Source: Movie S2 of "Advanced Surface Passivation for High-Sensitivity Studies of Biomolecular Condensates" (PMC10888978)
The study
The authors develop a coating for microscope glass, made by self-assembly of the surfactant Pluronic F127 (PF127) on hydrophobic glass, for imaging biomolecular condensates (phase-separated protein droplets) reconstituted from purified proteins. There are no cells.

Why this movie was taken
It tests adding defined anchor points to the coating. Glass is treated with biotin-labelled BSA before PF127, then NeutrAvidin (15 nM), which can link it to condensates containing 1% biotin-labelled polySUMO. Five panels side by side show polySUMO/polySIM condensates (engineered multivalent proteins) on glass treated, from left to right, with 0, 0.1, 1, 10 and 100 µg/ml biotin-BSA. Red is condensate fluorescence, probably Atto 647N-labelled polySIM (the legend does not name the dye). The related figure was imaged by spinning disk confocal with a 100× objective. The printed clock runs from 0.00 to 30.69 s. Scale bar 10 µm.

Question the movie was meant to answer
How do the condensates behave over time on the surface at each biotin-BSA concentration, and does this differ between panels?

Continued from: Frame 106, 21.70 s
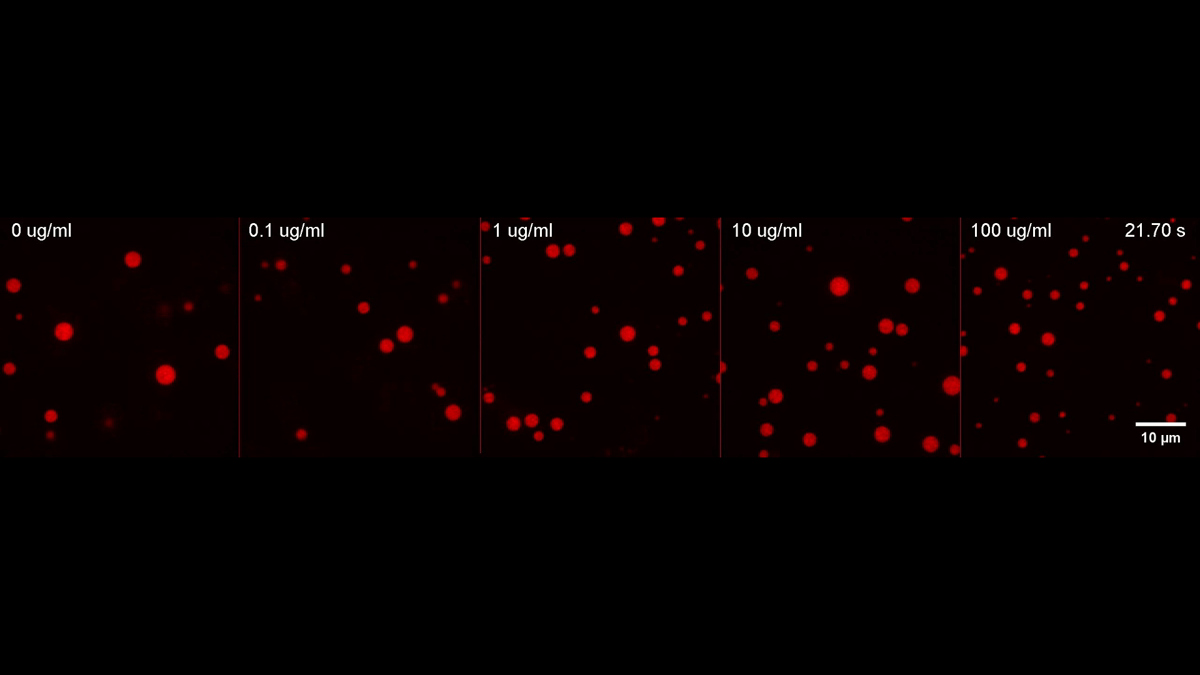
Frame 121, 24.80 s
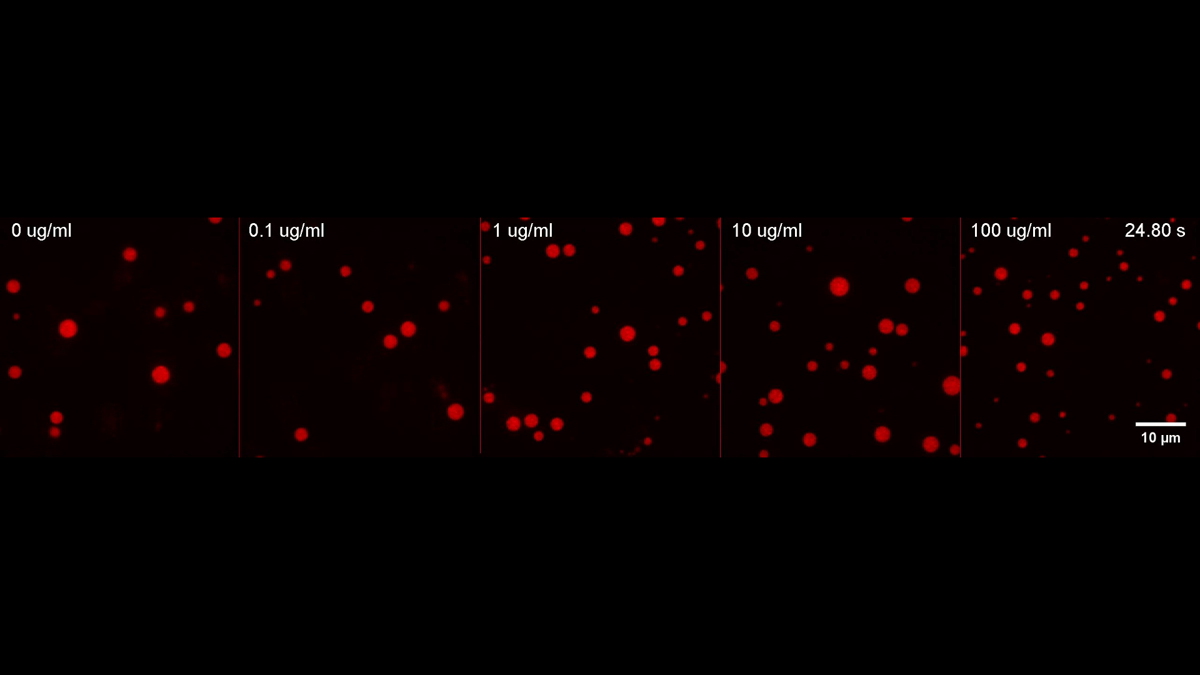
The loosely held droplet at 10 µg/ml escapes. After about 5 s of jittering near one place it fades between 24.49 and 24.80 s while its captured neighbours stay fixed and bright. It most likely broke its few bonds and left the focal plane, since fusion with a neighbour or bleaching would look different. Even a densely anchored surface can thus lose a newly arrived droplet before enough bridges form.

At 0.1 µg/ml, the small pair looks physically joined. Its members keep about 1.6 µm between centres, become similarly bright by 23.3 s, then fade together by 24.80 s as two faint spots. They may be stuck and fusing very slowly, or held apart by a thin film of solution. The 3 µm droplets beside them move independently, about 4.2–4.9 µm apart.

On the bare coating, one droplet nearly vanishes and returns as its neighbour sharpens from a faint blur; the two largest shift about 1 µm in opposing directions, so no drift is shared.

At 1 µg/ml, a larger member of the string comes back into focus near 23 s, joined to smaller beads by a thin curved line, which supports focal-plane exit rather than dissolution.

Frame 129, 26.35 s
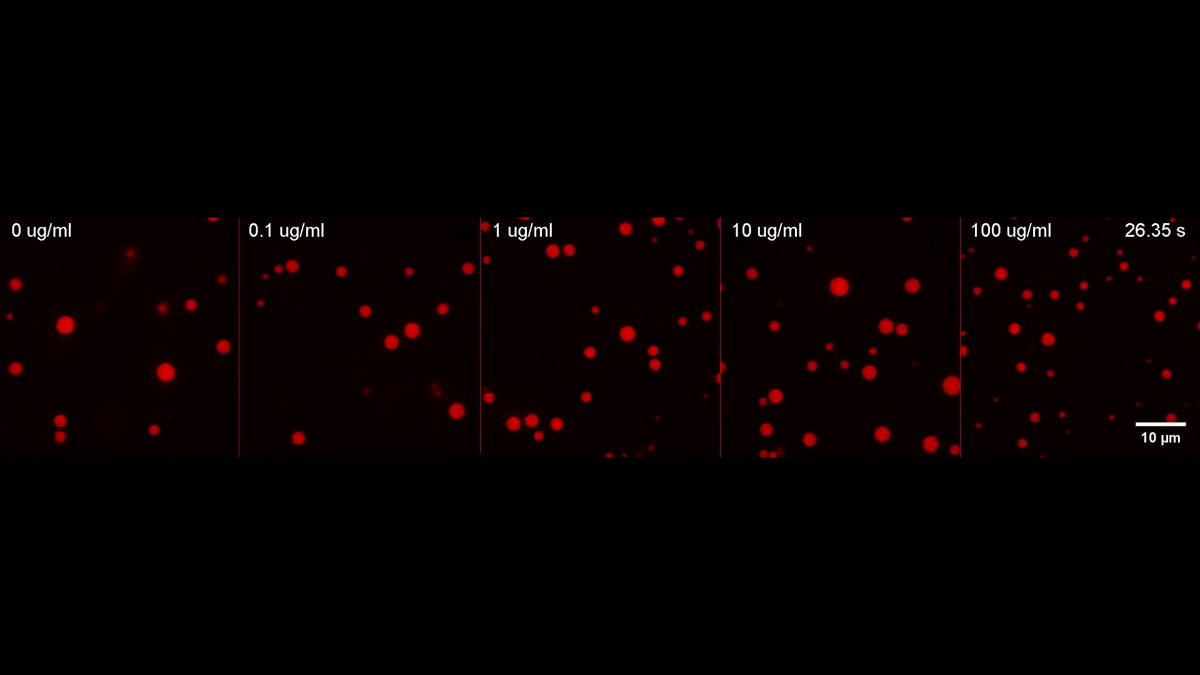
New droplets are arriving on the anchored surfaces. At 10 µg/ml, one comes into view from about 25.7 s at the field edge and settles beside a captured droplet, with a blurred companion next to it. At 1 µg/ml, a droplet appears near the string at about 26 s and at once keeps its place. These look like captures from solution, although both are cut by the field edge.

At 0.1 µg/ml, the small pair remains a faint, elongated body that moves about 1 µm without separating or visibly rounding up, which strengthens the case for sticking or very slow fusion, though defocus limits any view of the contact.

Proximity alone does not hold droplets together. On the bare coating, two neighbours move from about 2.9 to 3.6 µm apart, centre to centre, opening a clear gap that then partly closes. At 0.1 µg/ml, the two 3 µm droplets separate from about 4.1 to 4.7 µm.

On the bare coating, one droplet goes from a faint blur to a sharp disc within about a second as two others dim, one of them earlier over 3 µm across; the two largest move apart by roughly 1.5 µm, so drift is not shared. Other captured droplets stay fixed and round.

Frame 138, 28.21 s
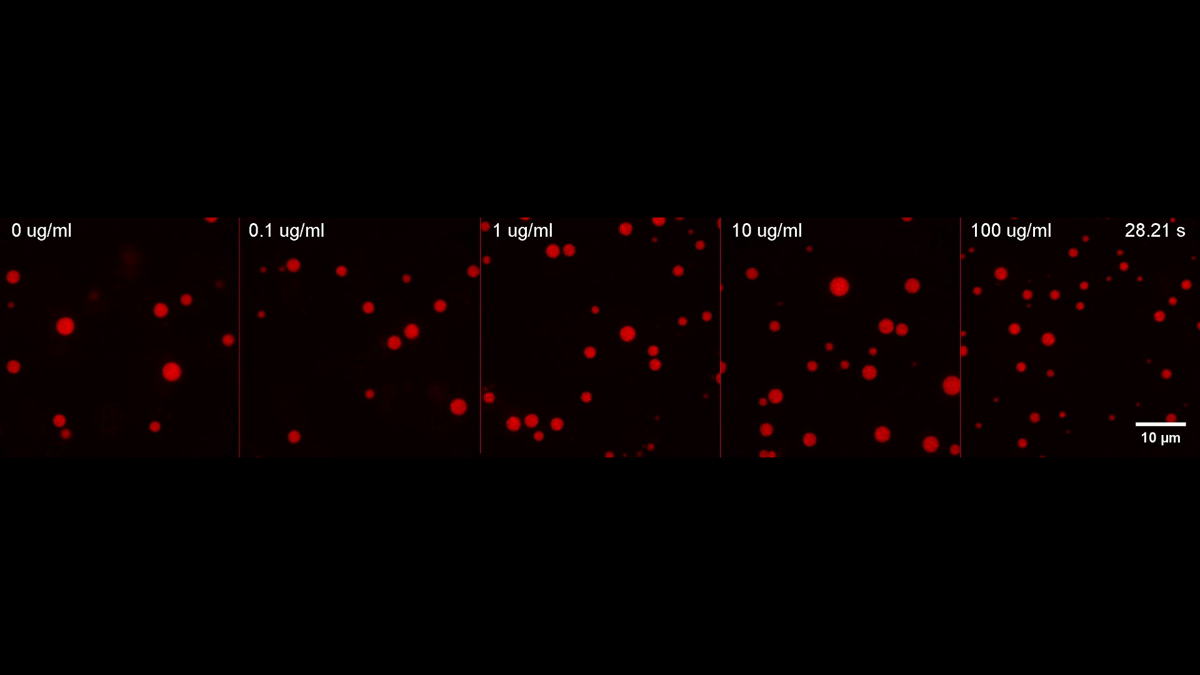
At 10 µg/ml, a newly landed droplet makes true contact with a captured one. The dark gap between them fills by about 27.9 s, leaving a two-lobed body that then holds still. This may be the start of fusion or simple sticking; the field edge cuts both droplets.

On the bare coating, two droplets pass through the focal plane in opposite senses, as individual thermal motion predicts. One sharpens to a bright disc nearly 3 µm across within about 0.6 s, then stays in focus. The other brightens briefly, then fades abruptly between 27.59 and 27.90 s. A micrometre-sized sphere should diffuse only about half a micrometre vertically in that time, but this is enough near its top or bottom, where a small shift greatly changes the optical section. A droplet earlier over 3 µm across also dwindles to a faint smear, so gravity may confine large droplets less firmly than I suggested.

The bare-coating pair about 3 µm apart turns without fusing. At 0.1 µg/ml, the two 3 µm droplets close to about 4.2 µm without touching; the small joined pair fades almost completely. The 1 µg/ml string now moves little. Nearly all other captured droplets remain fixed, round and evenly bright.

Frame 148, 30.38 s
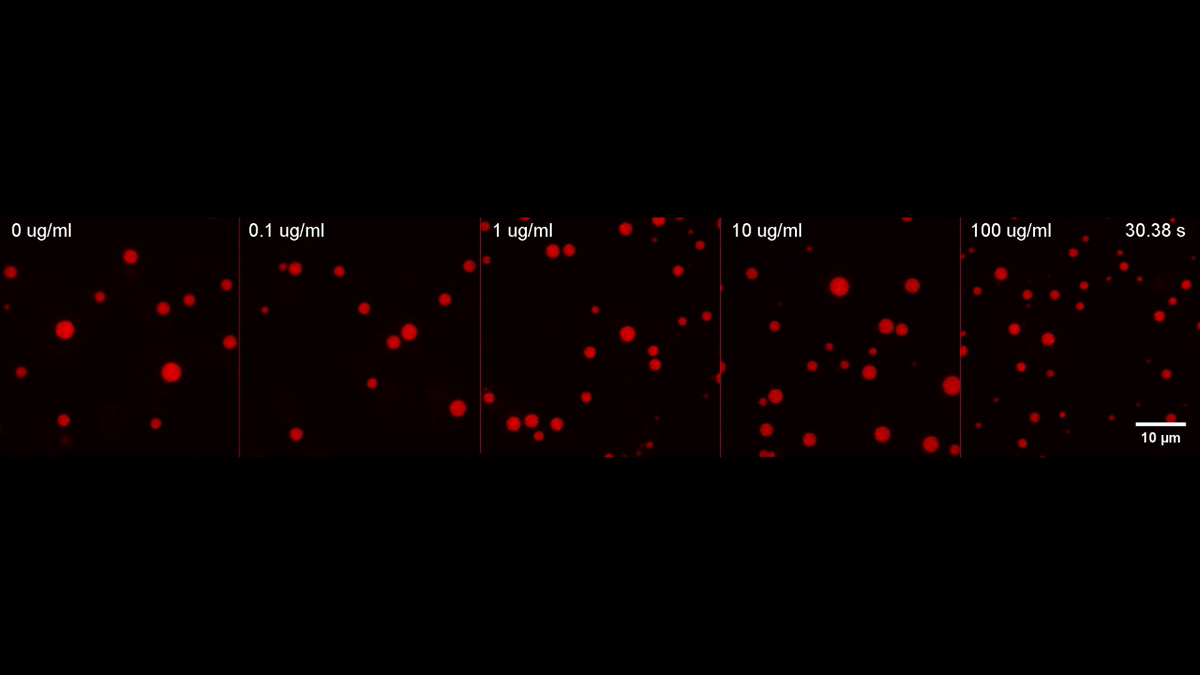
By the end of the movie, anchor dose still separates free from captured droplets. On the bare coating, one droplet sharpens partway, blurs again near 29.14 s, then becomes a bright disc over 2 µm across by 30.38 s. This back-and-forth fits thermal bobbing better than steady settling. The close pair loses its smaller member by about 29.14 s; its partner does not visibly grow and a faint smear later lies beside it, so defocus is likelier than fusion. One droplet wanders about 2 µm while one of the largest barely moves.

At 0.1 µg/ml, the two 3 µm droplets close to about 3.7 µm with a narrow dark gap still between them.

From 1 µg/ml upward, nearly all droplets stay fixed and round, including isolated ones only about 1 µm across. Immobilization thus shows no visible gain above 1 µg/ml. The exceptions are not defined by size alone: the string at 1 µg/ml still jiggles, by under 0.5 µm. At 10 µg/ml the newly landed droplet stays joined to its captured neighbour as a two-lobed body without rounding up. Round outlines argue against lateral spreading, though flattening onto the glass would need a side view.

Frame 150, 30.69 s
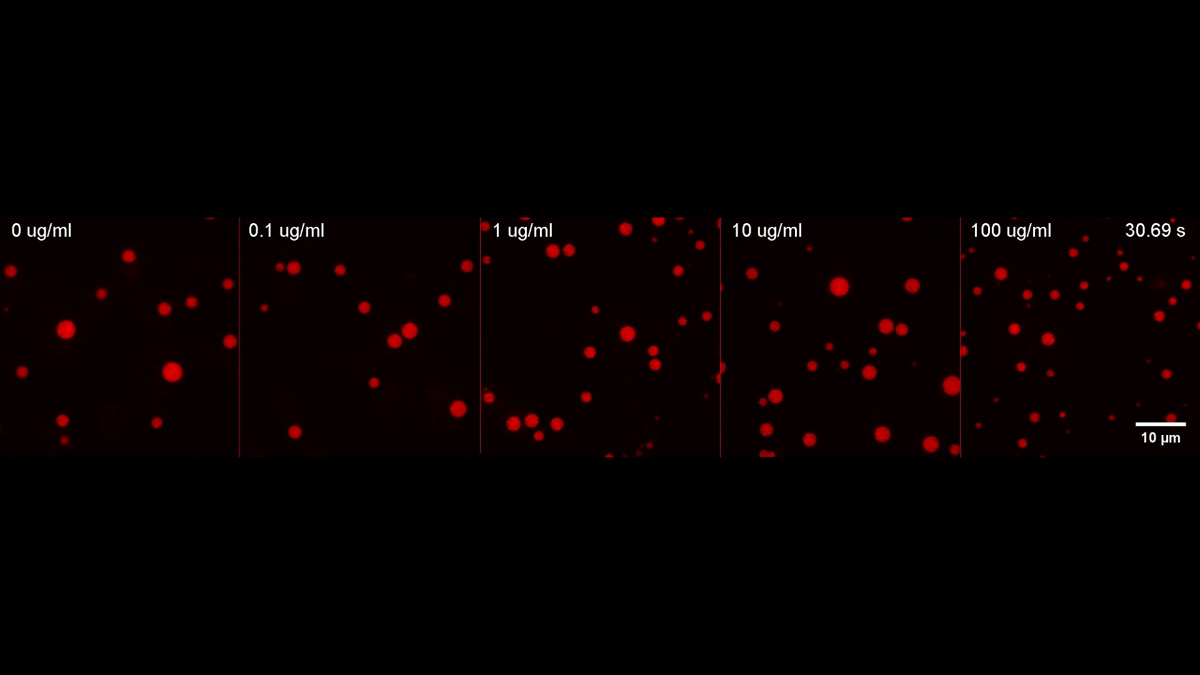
In the last 0.3 s, the unanchored droplets take single small thermal steps. On the bare coating, most droplets shift about 0.1–0.7 µm, close to what diffusion predicts for spheres of 1–3 µm near a wall, and the two largest move only about 0.2 µm. Several move roughly the same way but others go different ways, so there is no clear shared drift. One small droplet dims slightly as it moves, while a faint smear below a neighbour sharpens into a small droplet. If that smear was the lost member of the close pair, this supports defocus over fusion.

At 0.1 µg/ml, the two roughly 3 µm droplets are about 3.6 µm between centres and still have separate outlines; the movie ends before showing whether they would fuse.

At 1 µg/ml and above, captured droplets show no visible displacement, so the contrast in mobility persists to the end.

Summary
PolySUMO and polySIM form dense droplets through many weak SUMO–SIM bonds. PF127 gives these droplets little to hold, while NeutrAvidin can bridge surface biotin-BSA to the 1% biotinylated polySUMO. At 0.00 s, droplets are round at every dose. By 2.17 s, those at 0 and 0.1 µg/ml have wandered about 0.5–2 µm, while nearly all at 1 µg/ml and above stay in place, and this contrast lasts to 30.69 s.

Free droplets diffuse at about 0.05–0.24 µm²/s, faster when smaller and roughly half the value expected far from a wall, so the bare coating holds them hardly at all. They also fade and return as they move vertically. A shared drift near 10 s and joint dimming near 19.8 s suggest brief flow, stage or focus shifts. Captured droplets step only about 0.01 µm between exposures and keep steady size and brightness, probably because several bridges hold each one. Tethering itself is inferred from their immobility.

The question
Behaviour differs sharply between panels. Droplets at 0 and 0.1 µg/ml remain mobile, with no obvious difference between these doses; nearly all at 1, 10 and 100 µg/ml are immobile and round. The threshold therefore lies between 0.1 and 1 µg/ml, with no visible gain in immobilization above that. The exceptions are a string of linked small droplets at 1 µg/ml and a brief visitor at 10 µg/ml. Comparing 0.00, 8.06, 18.91, 26.35 and 30.69 s shows the contrast best.

The movie answers clearly for lateral mobility over 30 s, but only partly overall. It cannot show flattening against glass, longer-term stability or reproducibility, and without a no-NeutrAvidin control it does not prove that biotin bridging causes the capture. In another system, biotinylated tethers likewise stop FUS condensates moving and keep them round (PMC12262706).

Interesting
Capture can be incomplete. At 10 µg/ml a droplet about 1.3 µm across arrives by 19.2 s, jitters near one place for about 5 s, then leaves, while another lands near 26 s and stays beside a captured droplet. The first probably caught only one or a few bridges. Confidence is high for the arrival and departure, moderate for a loose tether. Fast z-stacks with labelled NeutrAvidin would test how many bridges make capture permanent.

The mobile material at 1 µg/ml is a string, not loose tiny droplets: its beads keep their spacing while it swings and bends, and equally small single droplets nearby are fixed. A fibre or stuck aggregate may link them. Confidence is high that they are linked, low on cause.

Contact rarely leads to visible fusion here. At 0.1 µg/ml a small pair stays joined from at least 9.3 s into the 26th second, about 1.6 µm apart, without rounding up; at 10 µg/ml a landed droplet and its neighbour form a two-lobed body. In the paper's Movie S1, two larger free droplets need about a minute to round up after touching, so 30 s may be too short, although smaller droplets should fuse faster. Confidence is moderate that the pair is stuck. Longer recordings or optical-trap fusion would help.

Droplets at 100 µg/ml start more numerous and mostly smaller. Dense anchors may catch them before they grow by fusion, but uneven settling or field choice could explain it. Confidence is low.

